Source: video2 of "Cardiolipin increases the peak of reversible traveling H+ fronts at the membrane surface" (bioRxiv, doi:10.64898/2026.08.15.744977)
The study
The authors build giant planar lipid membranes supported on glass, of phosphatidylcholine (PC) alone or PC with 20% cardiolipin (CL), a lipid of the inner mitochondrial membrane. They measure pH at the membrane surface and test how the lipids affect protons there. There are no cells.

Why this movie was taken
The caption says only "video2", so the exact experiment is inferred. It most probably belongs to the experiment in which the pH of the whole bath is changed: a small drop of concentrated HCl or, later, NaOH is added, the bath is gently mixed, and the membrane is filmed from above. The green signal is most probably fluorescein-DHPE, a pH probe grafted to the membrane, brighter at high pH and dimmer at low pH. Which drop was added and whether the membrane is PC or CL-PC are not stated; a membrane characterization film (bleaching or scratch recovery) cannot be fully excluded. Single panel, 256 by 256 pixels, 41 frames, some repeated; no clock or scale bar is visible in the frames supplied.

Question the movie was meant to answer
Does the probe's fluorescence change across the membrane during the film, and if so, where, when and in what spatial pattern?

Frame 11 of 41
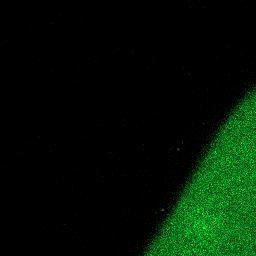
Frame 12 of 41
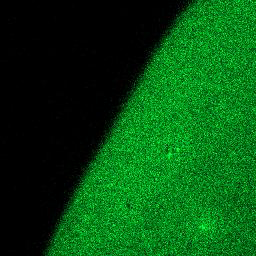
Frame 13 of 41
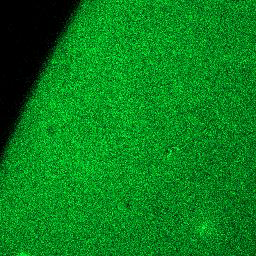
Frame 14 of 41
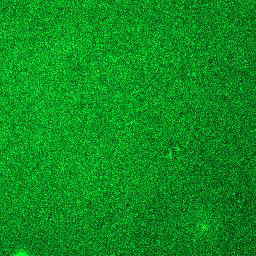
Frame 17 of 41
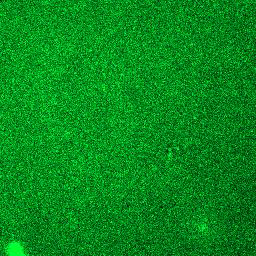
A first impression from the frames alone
Probe signal switches from almost none to full behind one smooth travelling border, with no intermediate level. The membrane lights as a directional front crossing roughly 40% of the field per frame (estimated by eye along the horizontal). Membrane just behind the border is already at its maximum, and membrane ahead of it is at the display floor. A bath pH change mixed over the sheet would be expected to pass through partial brightness, because fluorescein titrates over about two pH units and its monoanion still emits (established knowledge). The all-or-none contrast therefore implies a very steep neutralisation front, a large pH jump, or a cause that is not pH, such as a moving light edge, a filter or shutter edge, a passing meniscus, or a spreading sheet. If it is a pH front, the surface responds as a sharp travelling boundary and any whole-field average would mix two states.

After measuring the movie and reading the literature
Alkaline front re-lights the membrane; paper reports it
In this one film, made after base was added, a single border sweeps across a dark artificial membrane and turns its pH dye back on; the paper already reports this as an alkalinization front, some partial brightness does exist at the border, and the film cannot show whether the front runs along the membrane or marks base spreading in the liquid above.

What carries this front is untested. No flow tracer, soluble pH dye or pH-insensitive lipid dye is available in the films, so everything about mechanism below is inference.

What is seen is solid but narrow: one front in one NaOH film. The membrane is black for ten frames, then a smooth edge crosses in frames 11-13 at 87-96 pixels per frame. The supplement names this film as the NaOH return after the HCl front of video1. Video1 shows the opposite border, on the same field by shared fine structure and a shared defect. A speck glowing through both dark phases argues against a light or shutter edge. A pH change is much the best reading.

The reader's 'no intermediate level' and 'already at maximum' do not hold. The border is 17-20 pixels wide with a gradual bright side. In 232 of 236 tiles brightness then exceeds its final level, peaking near 12%, and relaxes over about five frames from local passage; a sham test in video1 gives no overshoot. How dark the dark side truly is could not be measured, though the paper's titration and its figure strips, taken on other optics, retain signal at low pH.

The front itself is not new. The paper describes all-or-none reversible fronts, pictures them in Fig 3A and models them in Fig 4B. Only the overshoot seems unreported. Its cause is open: it did not decay faster in brighter areas, which weakly opposes photochemistry, and its plateau does not keep falling, which opposes steady dilution.

I lean, at about even odds, to a neutralization front in incompletely mixed liquid. Fronts begin at the edge or under the injected flow, with all lipids tried, at speeds not significantly different between PC and cardiolipin, and the drop carries several times the bath's buffer. Liquid reaction fronts are known to be carried by gravity currents. The authors' autocatalytic wave stays a serious rival. Steady speed in video1 and the reported delay at a cut favour it; its simulated speeds are too low, and at Table 1's probe diffusion the observed speed needs a rate hundreds of times larger than listed. Separately, the printed proton diffusion coefficient is 100-fold above both its own fitted slope and Table 1.

A decisive experiment would image a soluble pH dye or beads just above the membrane beside a pH-insensitive lipid dye, with and without a membrane, while varying drop density and base dose. Laser power should be varied to test the overshoot.

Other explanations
1. Autocatalytic membrane wave (authors; about 30%). Test needed: membrane-only propagation without flow; not available. For: steady speed in video1, reversibility, delay at a cut. Against: simulated speeds of about 10 (alkaline) and 100 um/s (acid) versus measured 430-447 and 283-395 um/s. Table 1 gives probe lateral diffusion 1-10 um2/s and autocatalysis rate '1 to 10s' per s; standard KPP speed 2*sqrt(kD) then needs k of about 5,000-50,000 per s for 443 um/s (my arithmetic). I withdraw my earlier argument from border sharpness: the model's front diffuses at the probe's rate, which allows a border even sharper than seen.
2. Display black level exaggerating contrast, in addition to either mechanism (about 60%). For: Fig 1B leaves about 55% of the camera reading at pH 7, background included, and Fig 3A's dark side is grey; both are from other optics. Direct test inconclusive.
3. Moving light, filter or shutter edge: under 3%; the speck, same-field reversal and passage-locked decay are against it.
4. Spreading or healing lipid sheet: under 3%; same defects before and after, healing edges in video3 are ragged.
5. Meniscus or bubble: about 3%; no focus shift seen, no transmitted-light film to test it.
6. For the overshoot only, bleaching or a light-driven dark state beginning on deprotonation. Tested weakly: faster decay is expected where illumination is stronger, but tile thirds with video1 brightness 111, 124, 137 gave time constants 5.1, 6.1, 5.8 frames and amplitudes 0.127, 0.125, 0.114. That is against it, but brightness is a poor proxy for excitation and spans only 23%, so it remains open.

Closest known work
Nearest: the source preprint 10.64898/2026.08.15.744977, opened; same film, same front. Left as new: only the small passage-locked overshoot, seen in one film, cause untested.
PMC9953355 (opened, passages): fluorescein-DHPE on free-standing planar bilayers near pH 9 with little buffer; locally released protons pass a distant patch as a transient diffusive pulse. Same probe; differs in having no bath step and no lasting two-state border.
PMC13661639 (opened, passages): HCl microinjection at fluorescein-labelled collagen, travelling pH change fitted by one-dimensional diffusion (D about 2150 um2/s), convection considered; not a membrane, recovers.
PMC11082159 (opened, passages): radial A+B to C fronts in liquid, widened by gravity currents in 0.6-1 mm but not 0.2 mm gaps; supports plausibility of a liquid front only; no membrane or fluorescein.
PMC13367777, PMC10867892 (search abstracts only): lateral proton migration on membranes.

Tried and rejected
Duplicate or spliced frames: none across the switch; saturation at most 0.4% of pixels >=250. Hidden membrane texture in the dark phase: block correlation only 0.18 and no zero-shift peak against the lit image (0.026), while half-movie positive controls gave 0.25-0.51. Black level by variance: inconclusive. Source location by circle fitting: curvature intervals too wide and scan shear unknown; video1's fitted radii (about 4,300-10,600 px within six frames) do not fit simple circular growth from one point, not used. Slowing from 95.6 to 87.0 px: two steps and a rotating border, not claimed. Overshoot versus illumination: overall rank correlation -0.02, within passage groups mixed (-0.22 to 0.35). Border-sharpness argument against autocatalysis: withdrawn after reading Table 1. Overshoot relaxation as continuing dilution: the plateau does not keep falling but rises about 0.5% from frame 31 to 40, which a steady dilution would not give. Literature searches for an earlier bath-step front on a bilayer: none among results.

